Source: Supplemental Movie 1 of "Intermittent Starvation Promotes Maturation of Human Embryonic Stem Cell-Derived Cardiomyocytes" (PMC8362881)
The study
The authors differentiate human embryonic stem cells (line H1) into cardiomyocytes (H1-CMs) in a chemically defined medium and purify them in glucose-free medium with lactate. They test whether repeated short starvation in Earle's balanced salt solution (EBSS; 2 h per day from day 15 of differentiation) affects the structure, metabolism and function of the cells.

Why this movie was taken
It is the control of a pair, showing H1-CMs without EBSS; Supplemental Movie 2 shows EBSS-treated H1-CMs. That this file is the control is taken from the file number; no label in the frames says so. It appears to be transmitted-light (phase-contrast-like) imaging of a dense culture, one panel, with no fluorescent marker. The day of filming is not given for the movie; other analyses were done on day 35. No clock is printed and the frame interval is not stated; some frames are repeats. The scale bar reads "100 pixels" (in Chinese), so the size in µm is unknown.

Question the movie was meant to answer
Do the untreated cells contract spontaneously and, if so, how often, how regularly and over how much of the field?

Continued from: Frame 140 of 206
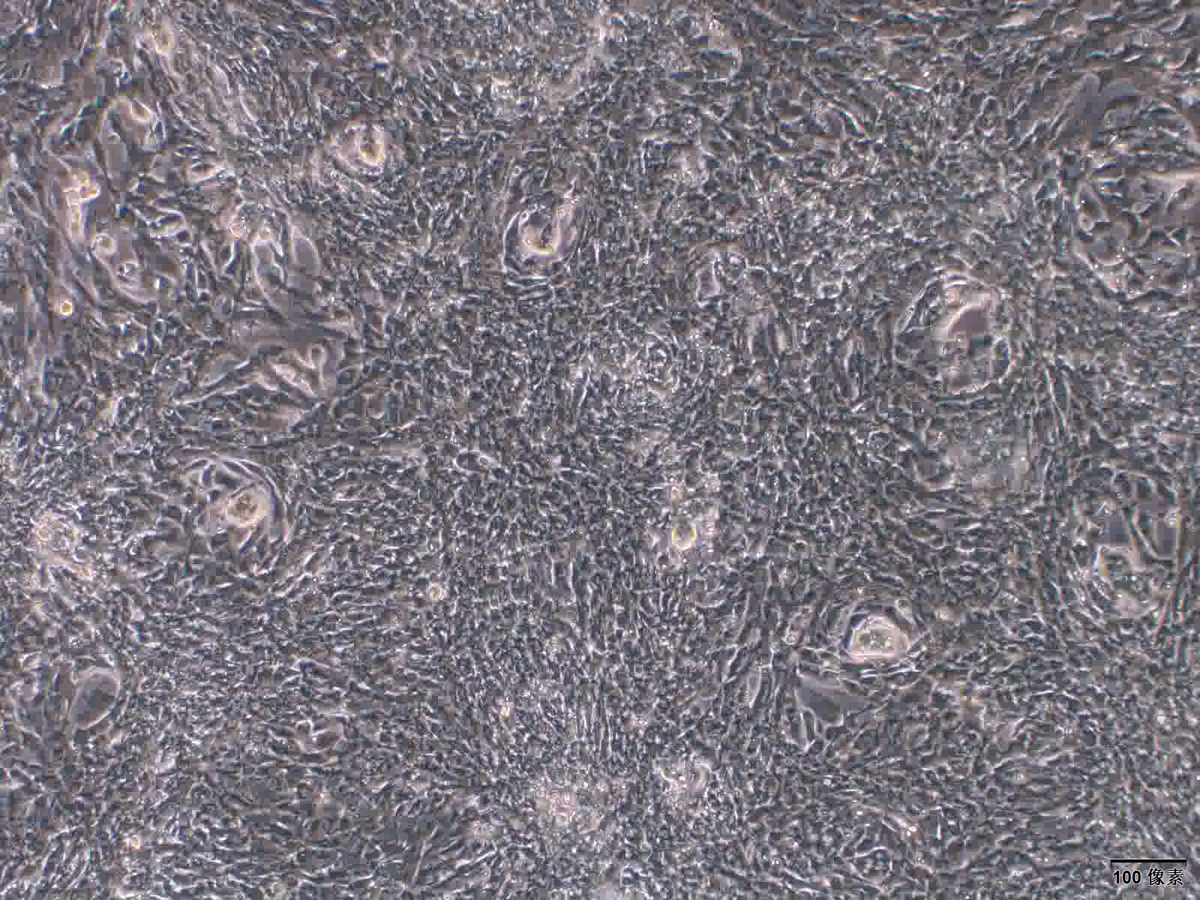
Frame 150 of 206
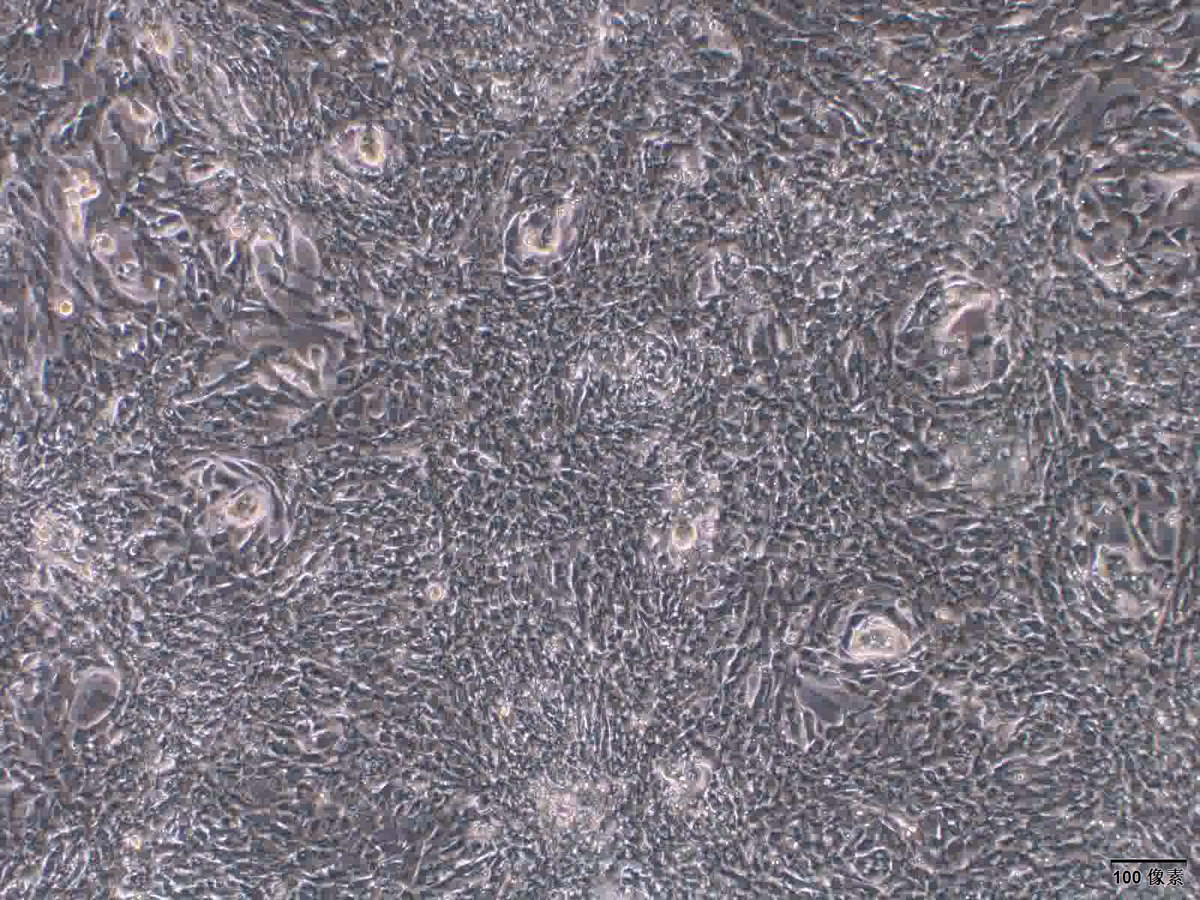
The sheet holds its fourth contraction. The packed cells stay gathered toward the granular clump and the other foci from frame 140 to about frame 148, and by frame 150 they have eased by about a tenth. The small cells between the central rounded clump and the large ring of flat cells are displaced less than those near the strongest foci, but in the same way as in earlier beats.

Uneven displacement does not mean uneven activation. In an anchored sheet each cell is moved by the difference between its own pull and that of its neighbours, so a contracting cell in a balanced position may hardly move while a passive neighbour is dragged. Other stem cell-derived cardiomyocyte monolayers also show contraction distributed heterogeneously through the field [PMC5805275].

Some of the stretched strips between foci may contain weaker myocytes or non-myocytes left after purification. The proportion cannot be read from the movie.

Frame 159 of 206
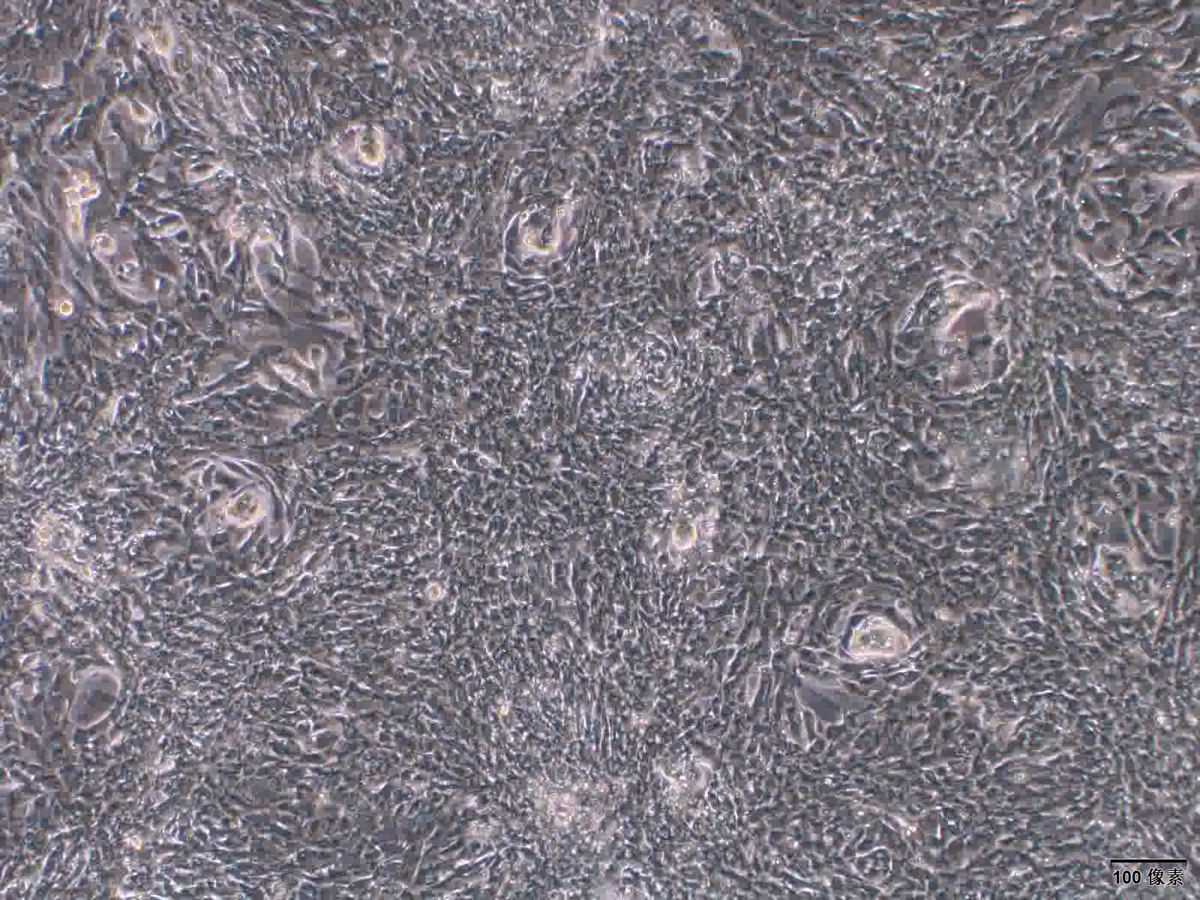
The sheet relaxes from its fourth contraction. The packed cells begin to move back at about frame 152, pass halfway at about frame 155 to 156, and by frame 159 have lost about four fifths of the shortening. The elongated cells leading toward the paired granular clumps slide back along the same axis on which they were drawn in.

The duration at half height is again about 20 frames, so four successive beats share nearly the same length. In a cardiomyocyte that length reflects how long the action potential lets calcium in and how fast calcium is removed, and neither appears to drift here.

Recoil is shared across the moving field to within about a frame. Had relaxation depended on each cell's private calcium cycle, more scatter would be expected; coupled repolarisation, together with elastic pull between neighbours, probably keeps it together.

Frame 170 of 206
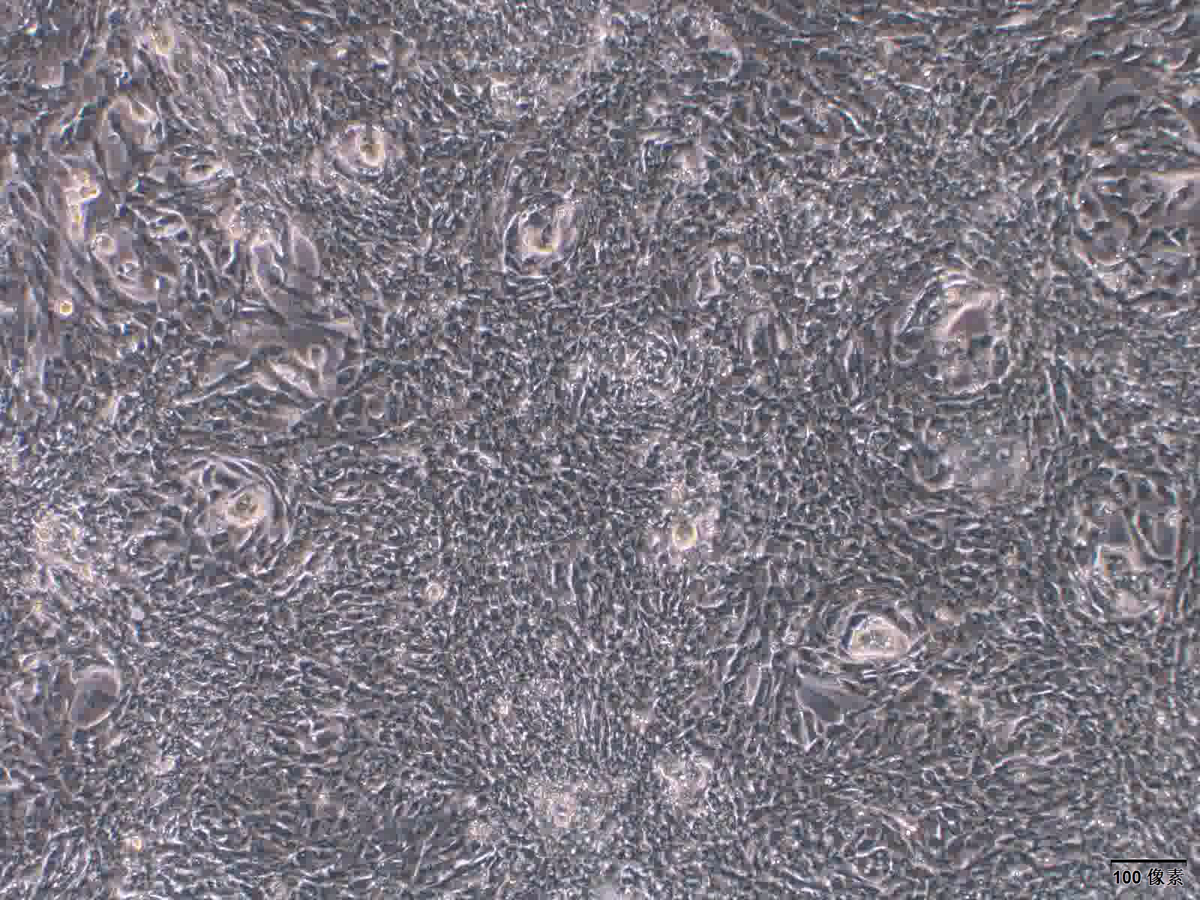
The sheet completes its recoil at about frame 160 and rests to frame 170. The packed cells are back at the same relaxed positions as in the previous pauses, including those around the granular clump and in the strips between foci that were stretched. The ringed clump, the thin flat cell beside it and the flat-cell island across the packed cells are also quiet, as expected between beats.

The altered outlines at frame 170 come without any shared pull and are compression. They do not mark a beat, and none is due yet if the cells keep the rhythm set so far.

The steady resting position after four beats argues against contracture, in which calcium remains high and cross-bridges stay attached. It also argues against fatigue of the dish adhesions, since detaching cells would not return so exactly to where they started.

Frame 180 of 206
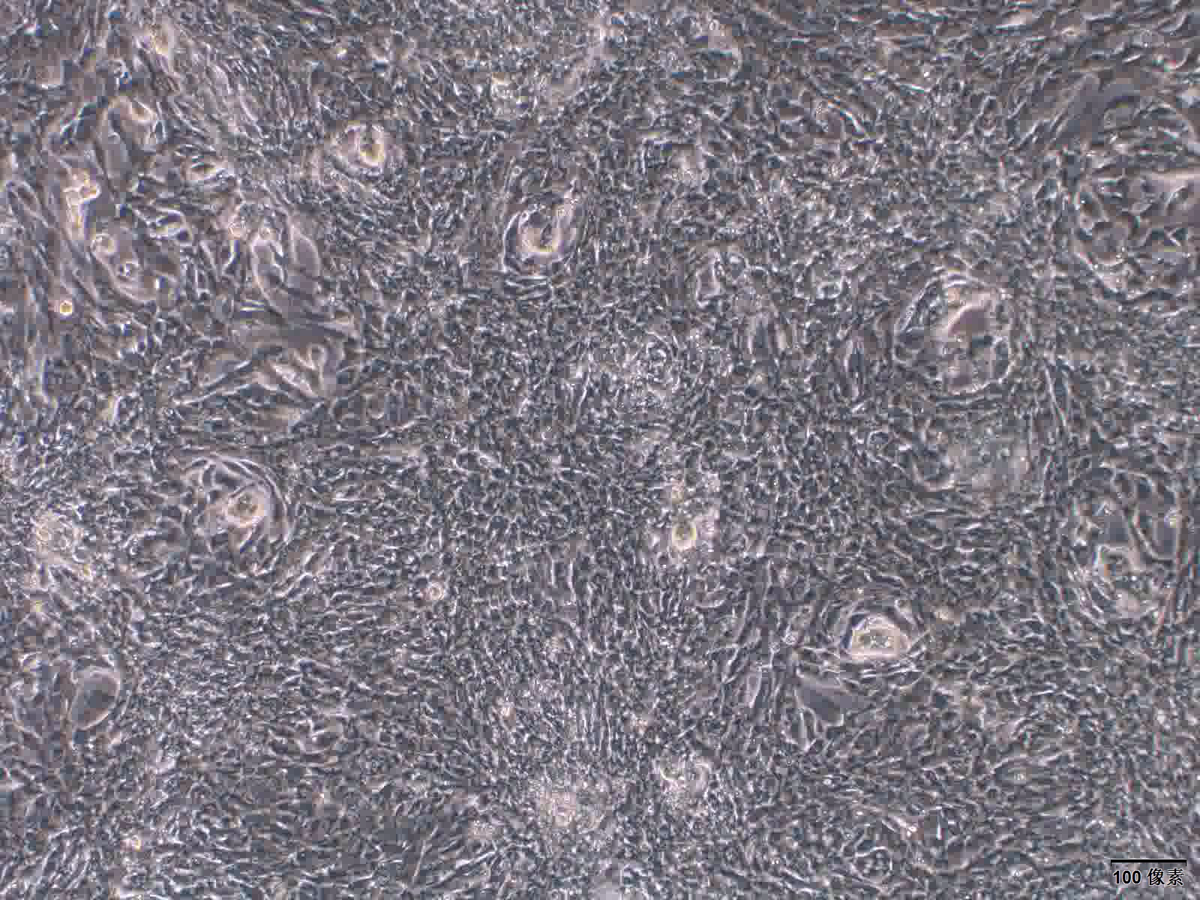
The sheet begins its fifth contraction after resting to about frame 174. The packed cells start to gather at about frame 175, pass halfway at about frame 178 to 179, and have covered nine tenths of the distance by frame 180. They converge again on the granular clump, on the packed cells beside the large flat-cell ring and on the other foci used in every earlier beat.

The thin flat cell beside the ringed clump is dragged slightly away from that clump during these contractions, while the clump itself moves little. This suggests that the flat cell is pulled passively by packed neighbours, although a contractile flat cell cannot be excluded.

Five onsets now lie about 43, 42, 43 and 43 frames apart. Such small variation, within the timing error that compression allows, implies a regular pacemaker that captures the sheet on every cycle without dropped or extra beats.

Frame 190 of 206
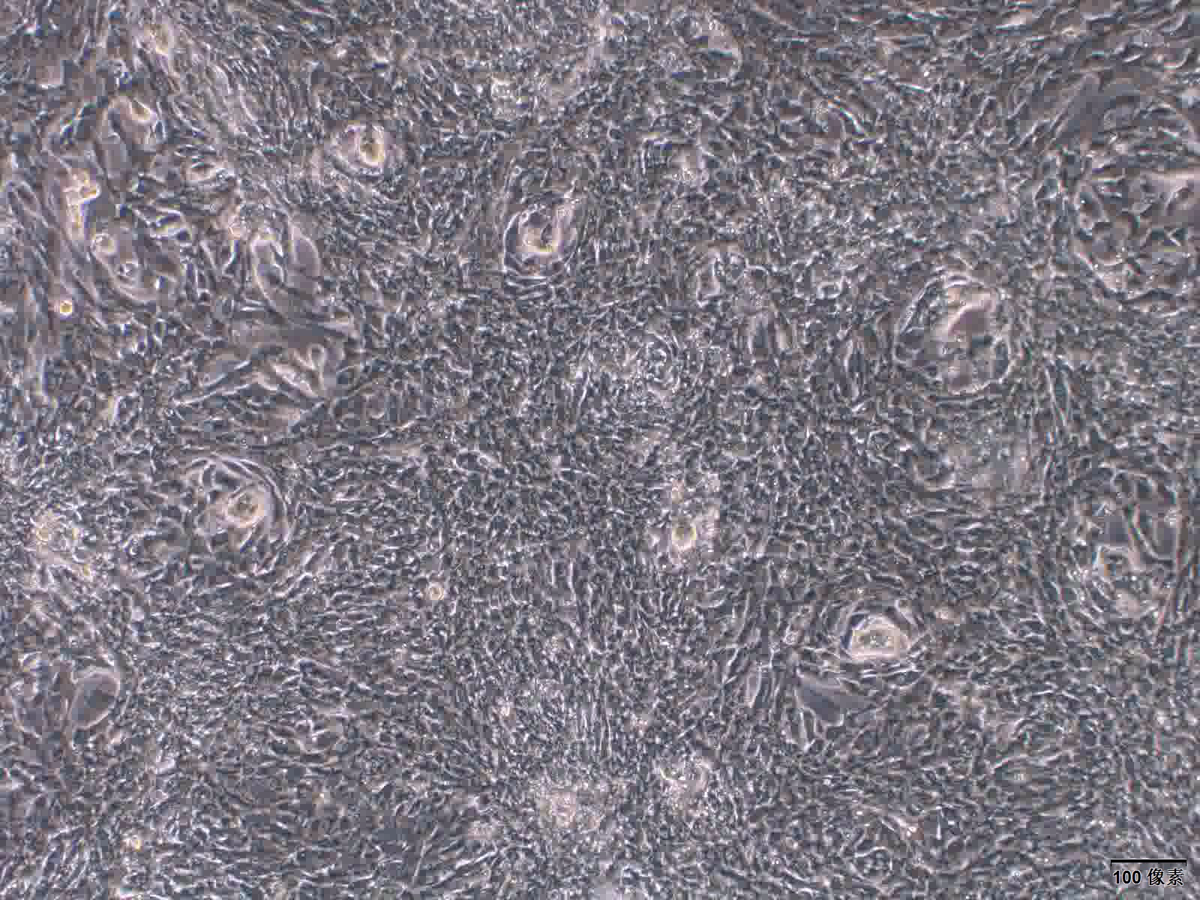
The sheet holds its fifth contraction. The packed cells draw in slightly further to about frame 188 and remain gathered to frame 190, so the small differences in outline during this interval belong to a sustained shortening and not to rest.

The depth of contraction equals that of the earlier beats to within a few percent. Constant depth at a constant rate indicates that the store of calcium in the reticulum refills to about the same level before each beat; a partly filled store or incomplete recovery of the calcium channels would tend to make beats alternate or fade. This is an inference from motion, since calcium itself is not recorded.

The resistance offered by the dish and neighbours also appears unchanged, because the same cells stop at the same places. The wide strips between the foci are again stretched by about as much as the foci shorten, around two percent in area.

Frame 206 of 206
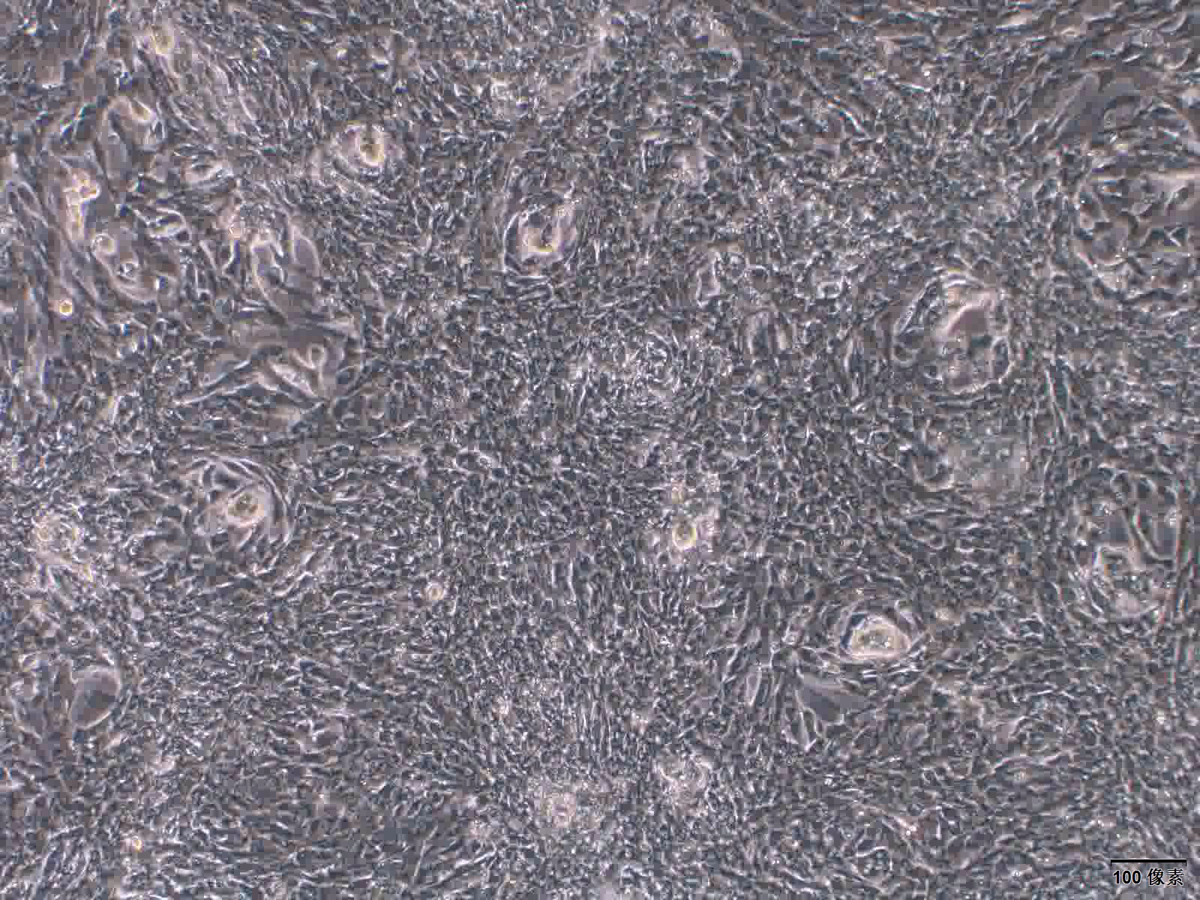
The sheet relaxes from its fifth contraction and ends the movie at rest. The packed cells stay drawn in to about frame 195, pass halfway back at about frame 198 to 199, and are nearly home at frame 200, where they stay to frame 206. The cells around the granular clump and beside the large flat-cell ring again recover their starting positions.

This presumed control therefore beats spontaneously: five complete contractions, about 43 frames from one to the next, each more than half shortened for about 20 frames. Rhythm, depth and pattern are nearly constant. Motion above the detection limit covers about four fifths of the field, and the regions start and stop together within about two frames, which supports a common impulse passed through coupled cells.

The remaining still places are mainly flat-cell groups, some rounded clumps and points between opposing pulls. Because the frame interval is unknown, the cycle cannot be given in beats per minute, and calcium and voltage remain unseen.

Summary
In other stem cell-derived cardiomyocytes, membrane pacemaker currents and calcium leaking from the reticulum together bring the cell to threshold [PMC13466060]. Calcium entry then triggers more release, myosin pulls on actin, and calcium removal lets the cell relax. Gap junctions can spread the impulse, so a coupled sheet shortens nearly together.

Here the dense sheet of small, mostly elongated cells beats five times. The packed cells draw together toward several fixed foci, among them the paired granular clumps and the cells beside the large flat-cell ring, while the strips between are stretched. Movements are small: usually less than a tenth of a cell's width, about a fifth at most places of strongest pull, with local area changes of about two percent. The sheet is drawn in at about frames 10–20, 53–66, 95–108, 140–152 and 180–195, and at rest at frames 1–2, 30–45, 72–88, 116–129, 160–174 and 200–206. Every beat returns to the same resting position, so there is no contracture. The sudden outline changes every ten frames are compression, separate from this rhythm.

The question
Yes, these cells contract spontaneously. Onsets lie about 43, 42, 43 and 43 frames apart, a variation within the timing error, so beating is regular over these five beats with none dropped or added. Each beat lasts about 20 frames at half its height, nearly half the cycle. About four fifths of the field moves detectably, with regional onsets within about two frames of each other, so this is one field-wide rhythm and not separate patches. Compression steps blur timings by a few frames, and the unknown frame interval prevents a rate in beats per minute. The companion starved culture also beats, with onsets about 49 to 59 frames apart and similar displacement, but without time bases and with one field each, the two cannot be compared in rate.

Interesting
1. The same foci shorten in every beat, and the same strips stretch. The foci may hold more or better aligned myofibrils, or the strips may hold weaker myocytes or non-myocytes. I am sure of the pattern, not the cause. Troponin T and sarcomere staining of the same field, with traction-force mapping, would separate these.

2. Some flat-cell groups and rosettes hardly move while packed cells nearby move several times as far. They may be non-contractile, firmly anchored, or balanced between opposing pulls. The thin flat cell beside the ringed clump is dragged, probably passively. Calcium imaging with troponin T and vimentin staining would show which flat cells are active.

3. The sheet stays shortened for a large part of each cycle. Long action potentials or slow calcium removal could explain this; smaller, slower calcium transients are known in human stem cell-derived cardiomyocytes [PMC4055054]. I am sure of the plateau in frames, not of its length in seconds. Simultaneous voltage, calcium and motion recording at a known frame rate would distinguish them.

4. Cells near the paired granular clumps tend to lead by about a frame and those around the large ring to trail by up to two. This could be a travelling impulse or delayed mechanical drag. I am unsure, because compression limits timing. In other sheets the electrical wave travelled in one direction although contraction began at several sites [PMC7511828], so voltage mapping at high speed is needed.

